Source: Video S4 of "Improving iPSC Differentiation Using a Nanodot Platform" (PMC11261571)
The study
The authors grow human induced pluripotent stem cells (iPSCs) on arrays of nanodots of increasing diameter during a cardiomyocyte differentiation protocol, measure gene expression, and use the expression patterns to choose small-molecule drugs to test during standard differentiation without nanodots.

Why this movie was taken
It is one of five recordings (control and four drugs) made to look at the function of the differentiated cells. The cells are human iPSC line T0104, derived from blood mononuclear cells, put through the CHIR 99021/IWR protocol and given 1 µM carmofur from day 5 to day 7. Single panel, bright-field microscopy, grey scale, no fluorescent marker. The recording day is probably day 21 of differentiation, but this is not stated for this movie. Frame interval, real duration and scale are not given.

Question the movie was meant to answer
Do the cells or cell clumps show spontaneous beating after this treatment, and if so, where and over how much of the field?

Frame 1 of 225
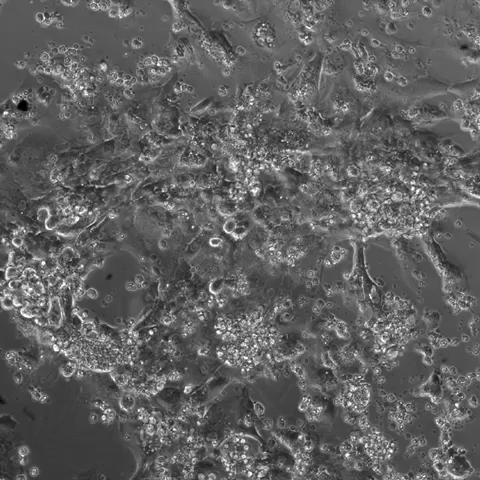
These human iPSC derivatives were pushed toward the heart lineage by activating Wnt signalling with CHIR 99021 to induce mesoderm, then blocking it with IWR so that mesoderm could become cardiac. Carmofur, known from other work as an acid ceramidase inhibitor and a 5-fluorouracil prodrug, was present on days 5 to 7, roughly when cardiac progenitors are specified, so it could alter both cell fate and survival. If cardiomyocytes formed, some should fire spontaneously: each action potential lets calcium in, the sarcoplasmic reticulum releases more, and sarcomeres shorten. Gap junctions pass the excitation on, so a coupled clump twitches as a unit and tugs on its neighbours. Without a calcium or sarcomere reporter, only that movement can reveal function here.

The culture is now a patchy, multilayered network rather than a continuous sheet. Flat, elongated cells, possibly stromal or fibroblast-like, spread between dense granular mounds, and taut-looking cellular strands bridge cell-free gaps, which suggests the tissue is under tension. Many small, round, refractile bodies sit on the mounds and over bare substrate; they are probably dead or detaching cells, though one frame cannot tie that loss to carmofur. Nor can it identify cardiomyocytes or show beating. The mounds and the strands and gap edges attached to them are where a contraction would show best.

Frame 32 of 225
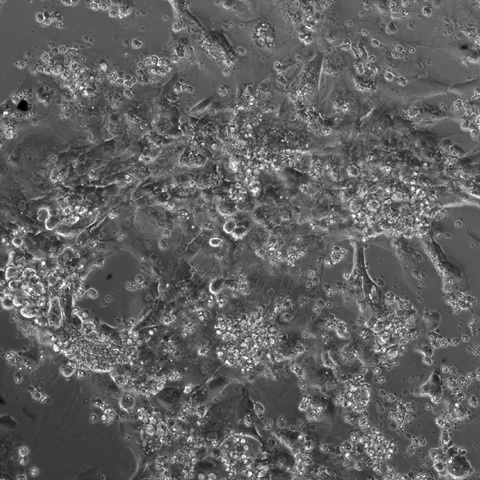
The tissue appears mechanically quiet over this stretch: no mound shortens, and no sustained contraction or remodelling is visible. The strands hanging from the large mound keep their length and angle, and the rim of the cell-free gap stays put, as do the round bodies on and beside the mounds. A strongly beating, coupled clump should pull on these attachments and then let them recoil.

This does not show that cardiomyocytes are absent. They may be too few, too immature or too weakly coupled to move the tissue, or they may be resting between slow spontaneous beats. With the frame interval unknown, the pause cannot be compared with a beat period, and a brief twitch that relaxed fully between the moments compared would be missed. The unchanged strands still fit static tension, which stromal-like cells could maintain through actomyosin without any cardiac excitation.

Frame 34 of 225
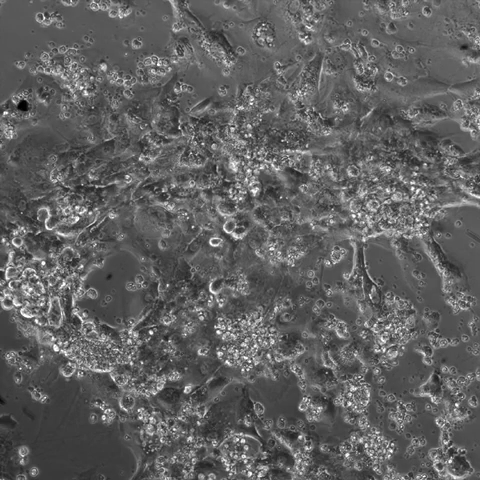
The tissue is mechanically at rest until the last of these consecutive frames, when the faintest trace of a pull appears. Up to frame 33 no part of the culture moves. At frame 34 the large mound and the tissue around the crescent-shaped cell, near the middle of the culture, shift by a barely detectable amount, while the mound below the enclosed gap, the strands and the loose round bodies keep their places.

Two separate places moving in the same frame, with the bare substrate still, would fit the first moment of a contraction: an action potential has let calcium in, and the first cross-bridges are taking up slack before much force reaches the neighbours. The shift is far too small to prove that. Because the tissue was so still just before, it is unlikely to be stage drift or slow crawling, but a real beat must grow over the next frames, converge on the shortening cells and then reverse. So far, cardiac differentiation after carmofur is neither shown nor excluded.

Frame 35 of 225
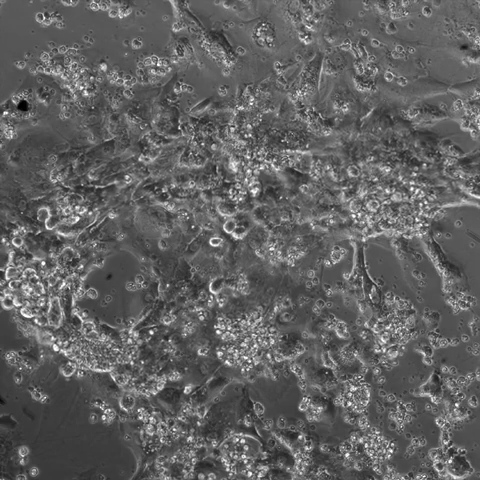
The tissue is now contracting in several places at once. In this one-frame step the large mound begins to shorten clearly: its small bright cells on the side away from the culture's centre move inward, and the layered tissue next to it is drawn toward the mound. The mound below the enclosed gap, the tissue around the clump beside the gap and the packed central mound start to move in the same frame, by smaller amounts. The bodies lying inside the gap and the bare substrate stay put, so the stage has not shifted.

This speed and convergence fit cardiomyocytes whose calcium is rising after an action potential, so that sarcomeres shorten and carry the overlying round cells along. Distant patches starting almost together suggest that excitation is spreading quickly through gap junctions, though one patch could also tug on another. The movement has only begun, and the cells must return before it can be called a full beat.

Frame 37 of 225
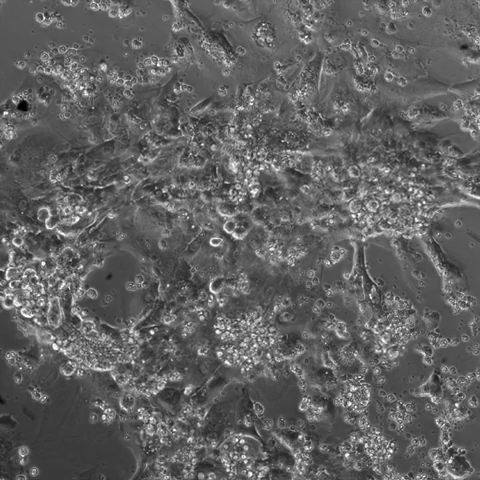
The contraction is building quickly across much of the culture. Cells from several sides converge on the large mound: the small bright cells on its far side move toward the culture's centre, while the isolated round cell on its centre-facing side moves the opposite way, into the mound. The distance between these two groups is now about 5% shorter than at rest, which is what active shortening between them would produce.

Tissue on the other side of the culture takes part. Cells next to the clump beside the enclosed gap are drawn down toward it, and the mound below the gap lifts toward the gap. Each area moves in its own direction, so they are not all being dragged by one source; several patches of cardiomyocytes are probably excited together. The bodies inside the gap hold still, and the thick strand below the large mound does not move, so that attachment is firmly anchored. No cell has yet begun to return.

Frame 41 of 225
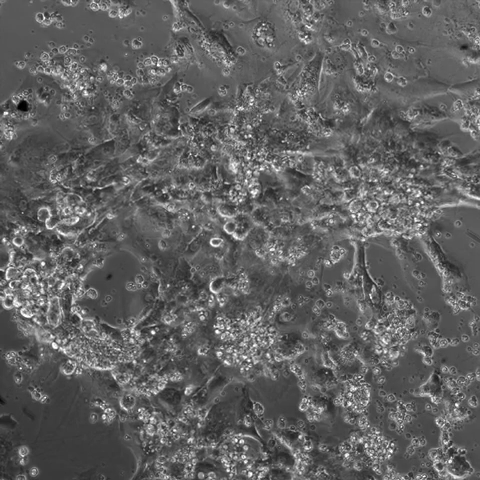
The cells continue to shorten, now more slowly, as the contraction nears its peak. In the upper part of the large mound the cells on opposite sides have come about 8% closer together than at rest. The bright cord of tissue running away from the mound along the edge of the neighbouring gap is pulled in with them, and a slender strand below the mound shifts slightly toward it, so force does reach some attachments. The thick strand beside it holds.

The mound below the enclosed gap keeps lifting toward the gap, and the tissue beside the clump moves further in, giving the clump a domed outline. The refractile round cells above the crescent-shaped cell, which hardly moved at first, are only now being drawn along. Their lag of a few frames suggests that they are carried passively by neighbours rather than contracting themselves. The slowing probably means that cross-bridge force is coming into balance with the stretched surroundings. Relaxation has not started.

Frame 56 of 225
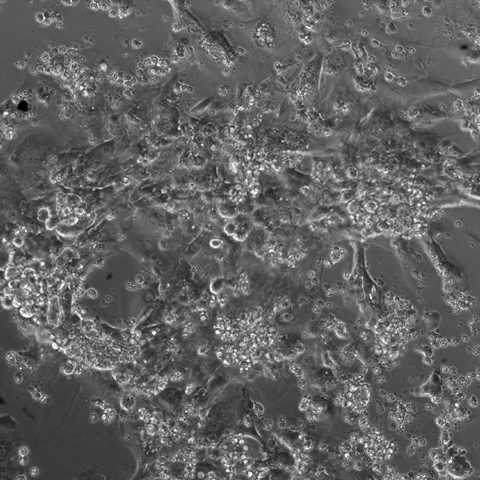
The contraction reaches its peak and the large mound then starts to relax. Shortening creeps on until about frame 50, when the far-side cells of the mound have been drawn in by about 1% of the field width and the upper mound is just over 9% shorter than at rest. The tissue holds this shape for a few frames while calcium is presumably still high.

From about frame 52 the cells next to the mound on its centre-facing side move back toward the culture's centre, quickly and together, and by frame 56 the isolated round cell there has returned most of the way. This inward-to-the-culture movement is recoil, not a pull: these cells were carried into the mound earlier and are now released as calcium is pumped away and stretched neighbours spring back. The mound below the enclosed gap and the clump beside it remain nearly fully contracted, so relaxation is not simultaneous across the culture. Cardiomyocytes there may hold calcium longer, or they may be kept short by less elastic surroundings.

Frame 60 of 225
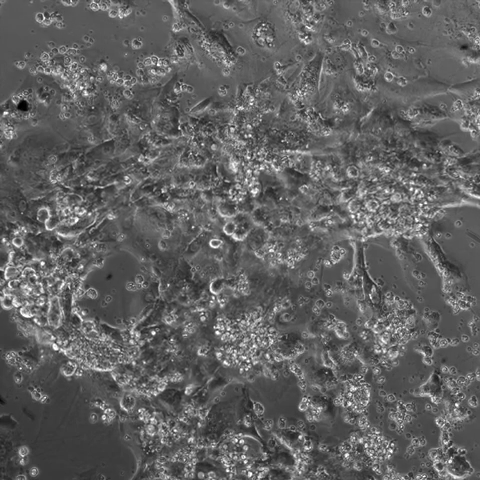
Relaxation now spreads through the rest of the culture, which establishes this as a full contraction-and-return. Cells on the far side of the large mound move back outward, away from the culture's centre, and have covered about three-quarters of the way to their resting places by frame 60. The isolated round cell on the centre-facing side is already home.

The mound below the enclosed gap and the tissue beside the clump are also in their main recoil, each reversing its own earlier path. The packed central mound and the round cells above the crescent-shaped cell lag behind. A movement that retraces itself in several places fits cardiomyocytes pumping calcium back into the sarcoplasmic reticulum so that cross-bridges detach; crawling or drifting debris would not do this. The staggered release probably reflects patches with different calcium decay or different elastic load, although the overlying cells report only movement. Rhythmic beating still needs a repeat.

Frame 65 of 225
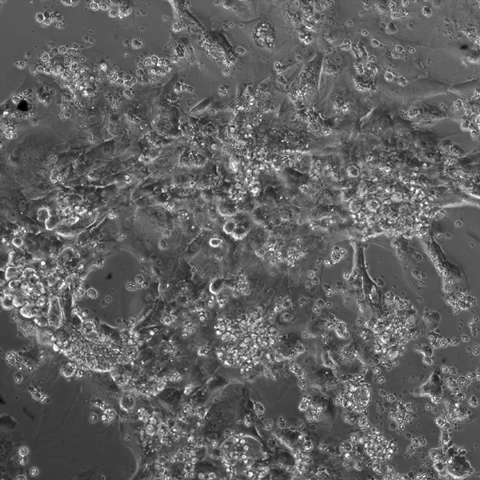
The culture is finishing its relaxation. The large mound is almost back to its resting shape, while the slower areas make their main return: the part of the mound below the enclosed gap nearest the culture's centre, the packed central mound, the crescent-shaped cell and the refractile round cells above it. All move back along the paths they took during the contraction, and most are close to home by frame 65.

The movement around the crescent-shaped cell is therefore probably late recoil from the same beat, rather than a new pacemaking site. Cells lying over non-cardiac tissue may return more slowly because that tissue is compliant and viscous, or the cardiomyocytes beneath may clear calcium more slowly than those in the large mound. The bodies inside the gap hardly move, so the stage is steady. The contraction has now involved patches across much of the field, but a second beat is needed to show a rhythm.

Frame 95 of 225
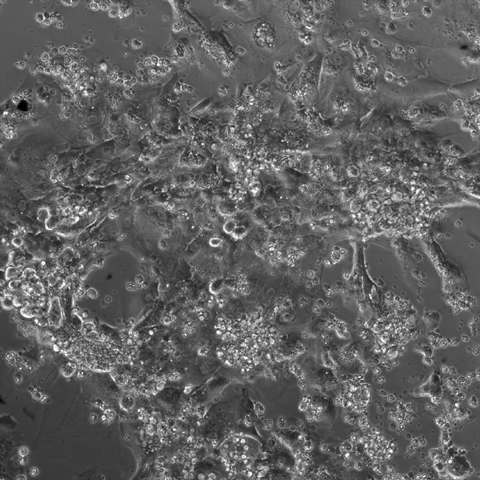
The tissue completes its relaxation and then rests. Over the first several frames the slowest areas, the packed central mound and the inner part of the mound below the enclosed gap, settle the last small distance back. By roughly frame 75 the cells have regained their positions from before the contraction, and they hold them to the end of the interval. The crescent-shaped cell and its neighbours have returned too, which leaves no sign of a separate contracting site there.

This return to the same arrangement shows that the beat was elastic: the tissue was stretched and released without being remodelled. Counted from its first pull, the contraction and the bulk of the recoil took some 30 to 40 frames, and the quiet since then is diastole-like. Calcium is presumably low, cross-bridges mostly detached, and any pacemaking cells depolarising slowly toward their next threshold. No second beat has occurred, so a rate cannot yet be given.

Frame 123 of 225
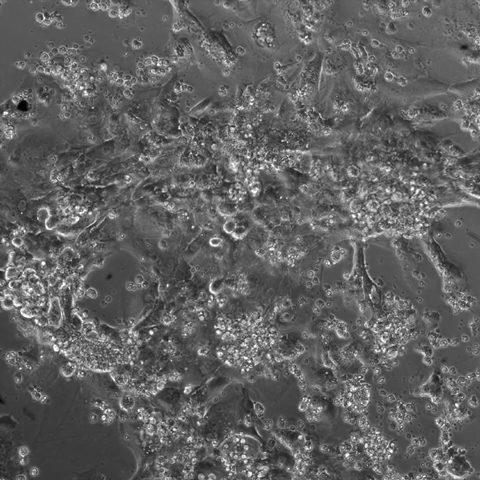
The tissue rests for almost the whole interval. From frame 95 to 122 no part of the culture moves: the cells of the large mound, the mound below the enclosed gap, the crescent-shaped cell and the packed central mound all hold their resting positions. There is no weak or partial beat in this pause, so the pacemaking source, wherever it lies, simply has not fired, or none of its excitation reached contractile cells.

At frame 123 the quiet ends. The large mound and the tissue around the crescent-shaped cell shift slightly in the directions they took at the start of the first contraction, and these are the same two places that moved first then. A second action potential has probably just let calcium into these cells. The strands and the bodies inside the gap are still. The long, complete pause followed by an abrupt start fits slow spontaneous firing better than random twitching, but the pull must still grow and reverse.

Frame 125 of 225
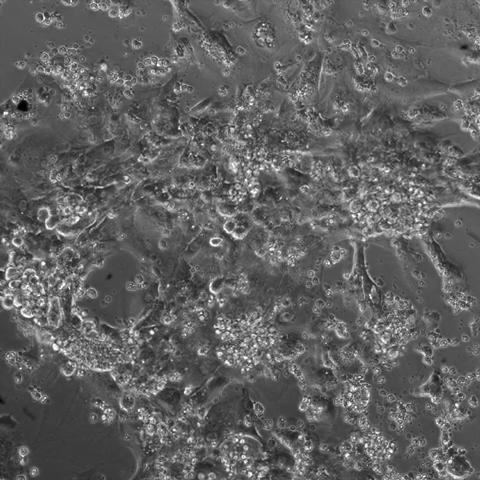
The culture is contracting for a second time, and in the same pattern as before. Over these two frames the far-side cells of the large mound move inward, the isolated round cell on its centre-facing side moves into the mound, and the upper mound is already about 4% shorter than at rest. The tissue beside the clump next to the enclosed gap is drawn toward the clump, and the mound below the gap begins to lift toward it. Bodies inside the gap stay put.

The same cells moving the same way after a long rest make spontaneous beating by cardiomyocytes much the best explanation. Distant areas again start within about a frame of each other, which fits excitation carried by gap junctions through the patchy tissue. The second beat began about 88 frames after the first. One interval cannot show whether the rhythm is regular, and without the frame interval it cannot be turned into a rate.

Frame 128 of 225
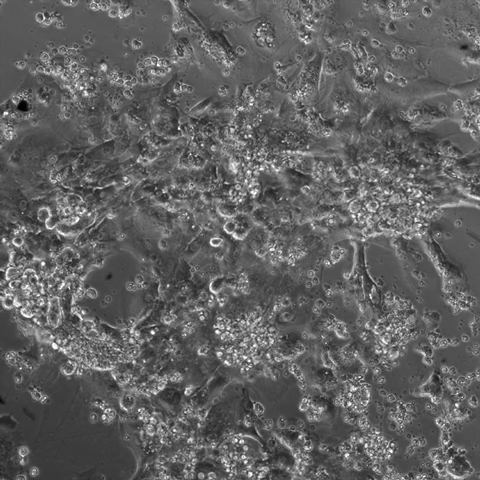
The cells keep shortening as the second contraction builds. The isolated round cell moves further away from the culture's centre, and this is a pull into the large mound rather than a release, because cells on the mound's far side move toward it at the same time. The upper mound is now about 7% shorter than at rest. The bright cord along the edge of the neighbouring gap is pulled in as well, and the slender strand below the mound shifts slightly toward it, while the thick strand holds.

The tissue beside the clump and the mound below the enclosed gap move as strongly as they did at this stage of the first beat. Each area converges in its own direction, so several patches of cardiomyocytes are probably active together. The round cells above the crescent-shaped cell again begin late, as passive passengers would. None of these cells has yet turned back.

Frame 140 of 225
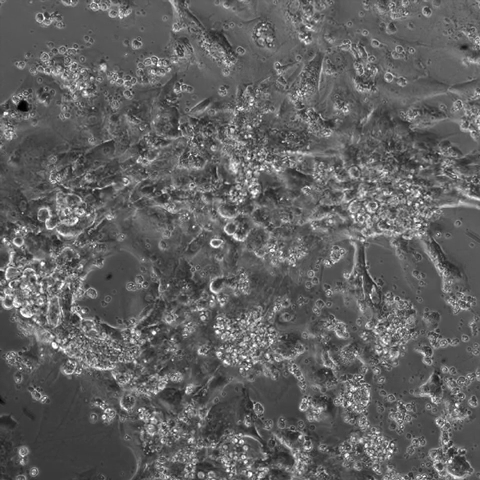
The second contraction reaches its peak and is held, so the stillness at the end of this interval is a contracted state, not rest. The cells creep further inward over the first several frames and by about frame 137 match their positions at the height of the first beat, with the upper part of the large mound about 9% shorter than at rest. They then stay there to frame 140.

The two peaks are almost the same in size and pattern, as expected if each action potential releases a similar amount of calcium into the same cardiomyocytes. The clump beside the enclosed gap has regained its domed outline, and the round cells above the crescent-shaped cell have now been carried fully along. The plateau probably reflects calcium staying high while force balances the stretched tissue. The bodies inside the gap remain in place, so this is tissue movement and not drift. The return has yet to begin.

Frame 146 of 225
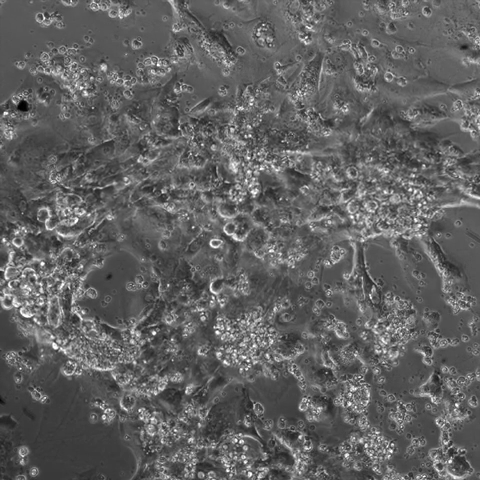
The large mound is now relaxing from its second contraction. The tissue holds its contracted shape for a frame or two; then, from about frame 142, the isolated round cell on the centre-facing side moves back toward the culture's centre and is nearly home by frame 146. The neighbouring layered tissue moves with it. As after the first beat, this movement toward the centre is recoil, with stretched neighbours pulling back as calcium falls and cross-bridges detach.

Cells on the far side of the mound have come about halfway back. The mound below the enclosed gap has returned less, and the clump beside the gap remains at its contracted extreme. The centre-facing side of the large mound therefore releases first in both beats, which makes the staggered relaxation a property of the tissue rather than a chance event. Differences in action potential length, calcium removal or elastic load could all produce it, and movement alone does not separate them.

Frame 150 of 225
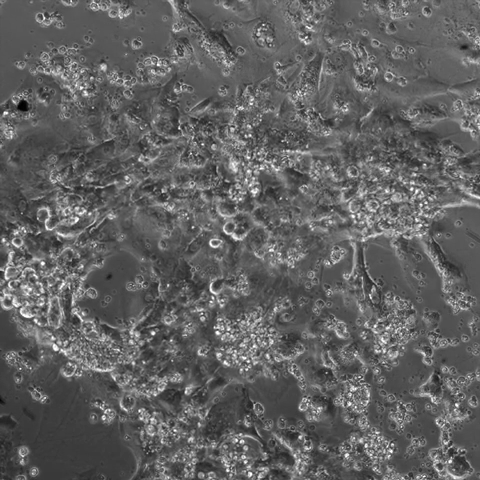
Relaxation continues and reaches the slower areas, making the second beat a nearly complete copy of the first. Cells on the far side of the large mound move outward and are about four-fifths of the way home. The mound below the enclosed gap makes its main return, most advanced near its outer edge, while the part nearest the culture's centre still holds more than half of its displacement. The clump beside the gap now loses its domed outline as the tissue around it is released.

The isolated round cell is already at rest, so the order of release is the same as before: the large mound first, then the clump and the mound below the gap. Two beats have now shown the same sites, size and sequence, about 88 frames apart from onset to onset. That supports repeated spontaneous excitation of cardiomyocytes in several coupled patches. Whether the interval is stable needs a third beat.

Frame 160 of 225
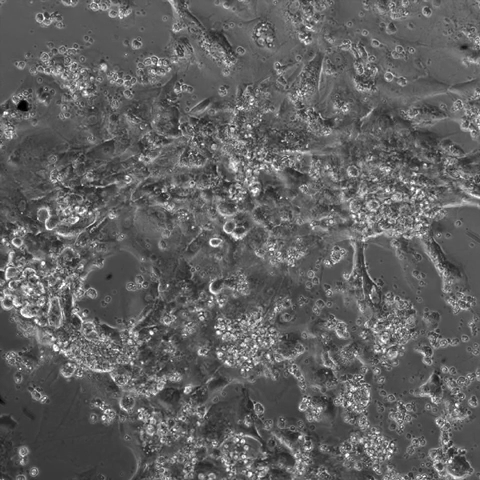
The culture completes its second relaxation and comes to rest. The last areas to return are the inner part of the mound below the enclosed gap, the packed central mound and the round cells above the crescent-shaped cell; all are within a small fraction of their resting positions by frame 160. The large mound and its attachments have already settled, and the strands neither tighten nor slacken further.

The texture changes around the enclosed gap are therefore the tail of a real recoil rather than flicker. The late return could reflect slower calcium removal in those cardiomyocytes or sluggish, viscous non-cardiac tissue above them. The same arrangement of cells has reappeared after both beats, so contraction leaves no visible lasting change. No new pull has begun, as expected if the source needs another long pause to depolarise.

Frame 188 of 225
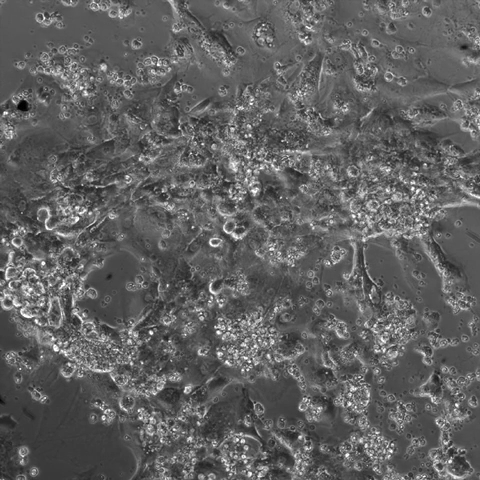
The tissue is at rest and shows no beat over this interval. After a last trace of settling, the large mound, the mound below the enclosed gap, the clump, the crescent-shaped cell and the packed central mound all hold the positions they had before the first and second contractions. No weak or partial twitch interrupts the pause at any of these sites.

This is the quiet phase expected of a source that fires once in roughly 90 frames. Calcium is presumably low and the cardiomyocytes relaxed, while any pacemaking cells drift slowly toward threshold. Because every site is silent together, as every site contracted together, there is no sign of patches beating independently at their own rates. That strengthens the case for a shared trigger, whether through electrical coupling or, less simply, mechanical pulling. If the first interval is repeated, the next contraction should begin a little after frame 210.

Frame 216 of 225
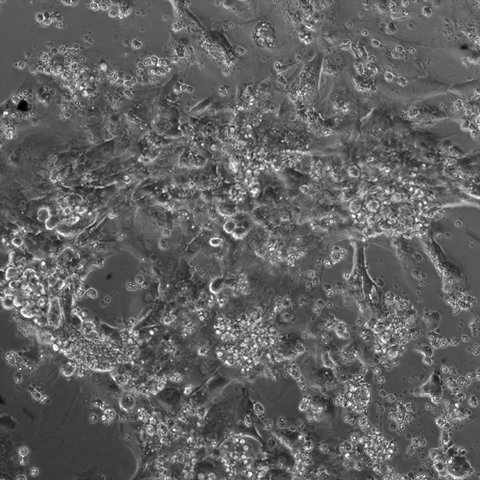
The third contraction begins at the end of this interval. The culture stays completely still until about frame 213. Then the large mound, the mound below the enclosed gap and the tissue beside the clump start to move within about a frame of each other. By frame 216 the upper part of the large mound is about 3% shorter than at rest, with the isolated round cell drawn into it and the far-side cells moving to meet it. The tissue around the crescent-shaped cell is also pulled along, while the bodies inside the enclosed gap stay put.

The onset comes about 91 frames after the second, against about 88 between the first two. A slow and fairly regular pacemaker is now well supported, though two intervals are too few to describe its variability. The same sites respond each time, so the trigger reliably reaches all the visibly contractile patches without obvious failure.

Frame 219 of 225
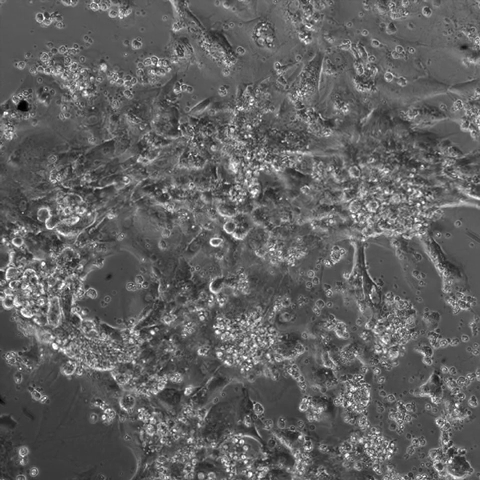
The cells are shortening strongly as the third contraction builds. The isolated round cell moves away from the culture's centre and into the large mound, while cells on the mound's far side move toward it, so the upper mound is now about 7% shorter than at rest. This is the pull of the beat, not its release. The bright cord beside the mound is drawn in with it, and the slender strand below shifts slightly toward it, but the thick strand does not yield.

The mound below the enclosed gap lifts toward the gap and the tissue beside the clump converges on it, as in both earlier beats. The rate and pattern of shortening have hardly changed between beats, which suggests that calcium release and the set of recruited cardiomyocytes are stable over the recording. The round cells above the crescent-shaped cell are only beginning to be carried along.

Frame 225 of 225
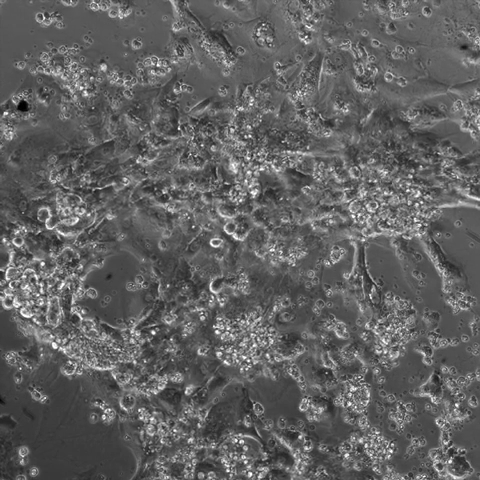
The third contraction is close to its peak when the movie ends, so the culture finishes contracted rather than at rest. The far-side cells of the large mound and the isolated round cell have reached about 95 to 100% of the displacement seen at the first peak, and the upper mound is nearly 10% shorter than when relaxed. Inward movement is slowing, as it did before the two earlier plateaus. The mound below the enclosed gap is almost fully raised and the clump beside it has its domed outline. The round cells above the crescent-shaped cell are still being drawn along.

Overall, this carmofur-treated culture contains cardiomyocytes that beat spontaneously, in several patches that contract almost together across a good part of the field, about once every 90 frames. The third relaxation is not recorded. Whether carmofur changed the extent or strength of beating cannot be judged from one field.

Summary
Human iPSC derivatives treated with CHIR/IWR and carmofur form a patchy, layered network in which cardiomyocytes beat spontaneously. The tissue rests until frame 33, contracts from about frame 34 to a peak near frame 50, relaxes from about frame 52 and is back at rest by roughly frame 75. A second beat starts near frame 123, is held around frames 137 to 141 and relaxes by about frame 160. A third starts near frame 214 and is almost at its peak when the movie ends. Between beats the cells return to the same resting arrangement and do not move. As a beat begins, calcium presumably rises and sarcomeres shorten, carrying the overlying round cells with them. Cells on opposite sides of the upper large mound come just under a tenth closer together at each peak.

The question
Yes, the culture beats. Two complete contraction-and-return cycles and the upstroke of a third are visible, with onsets about 88 and 91 frames apart, so the rhythm is slow in frames and fairly regular; a rate in time cannot be given. The strongest sites are the large mound with its surrounding layered tissue, the tissue converging on the clump beside the enclosed gap, the mound below the gap, and a smaller area beyond it at the field's edge. About three-tenths of the field moves measurably at the peak, in the same pattern in each beat. The bare areas, the thick strand below the large mound and many outlying clumps do not move, so the motion is not stage drift. Some moving areas are probably dragged rather than contractile. In the paper's control recording a similar comparison finds repeated movement only in a small focus covering about 1% of the field or less. That fits more extensive contraction after carmofur, but one field per condition, with unknown scale and no replicates, cannot establish a drug effect.

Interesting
First, distant patches start to contract within about one frame of each other, and the large mound and the tissue near the crescent-shaped cell move first in the first two beats. Each patch converges in its own direction, which argues against one source dragging all the others. Electrical coupling through the tissue between them is the likely cause, even though non-cardiac cells can impede conduction: in rat monolayers, coupled myofibroblasts slow it (PMC10920281). Confidence is moderate to high for a shared trigger and low for the site of the pacemaker. Faster calcium imaging, with and without a gap-junction blocker, would test both.

Second, relaxation is staggered although contraction is nearly simultaneous. The centre-facing side of the large mound lets go first, its far side about three frames later, and the mound below the gap two to five frames after that, in the same order in both complete beats. Longer action potentials, slower calcium removal or a different elastic load could explain this. Confidence is high for the order and low for the cause; paired voltage, calcium and traction recordings would separate these.

Third, force reaches the attachments unevenly. The bright cord beside the large mound is pulled in strongly and a slender strand shifts slightly, while the thick strand holds. The round cells above the crescent-shaped cell follow a few frames late, as passengers would. Stiff stromal cells may anchor the tissue while cardiomyocytes pull. Confidence is moderate; staining for cardiac troponin T and vimentin after recording, and cutting a strand, would test it.

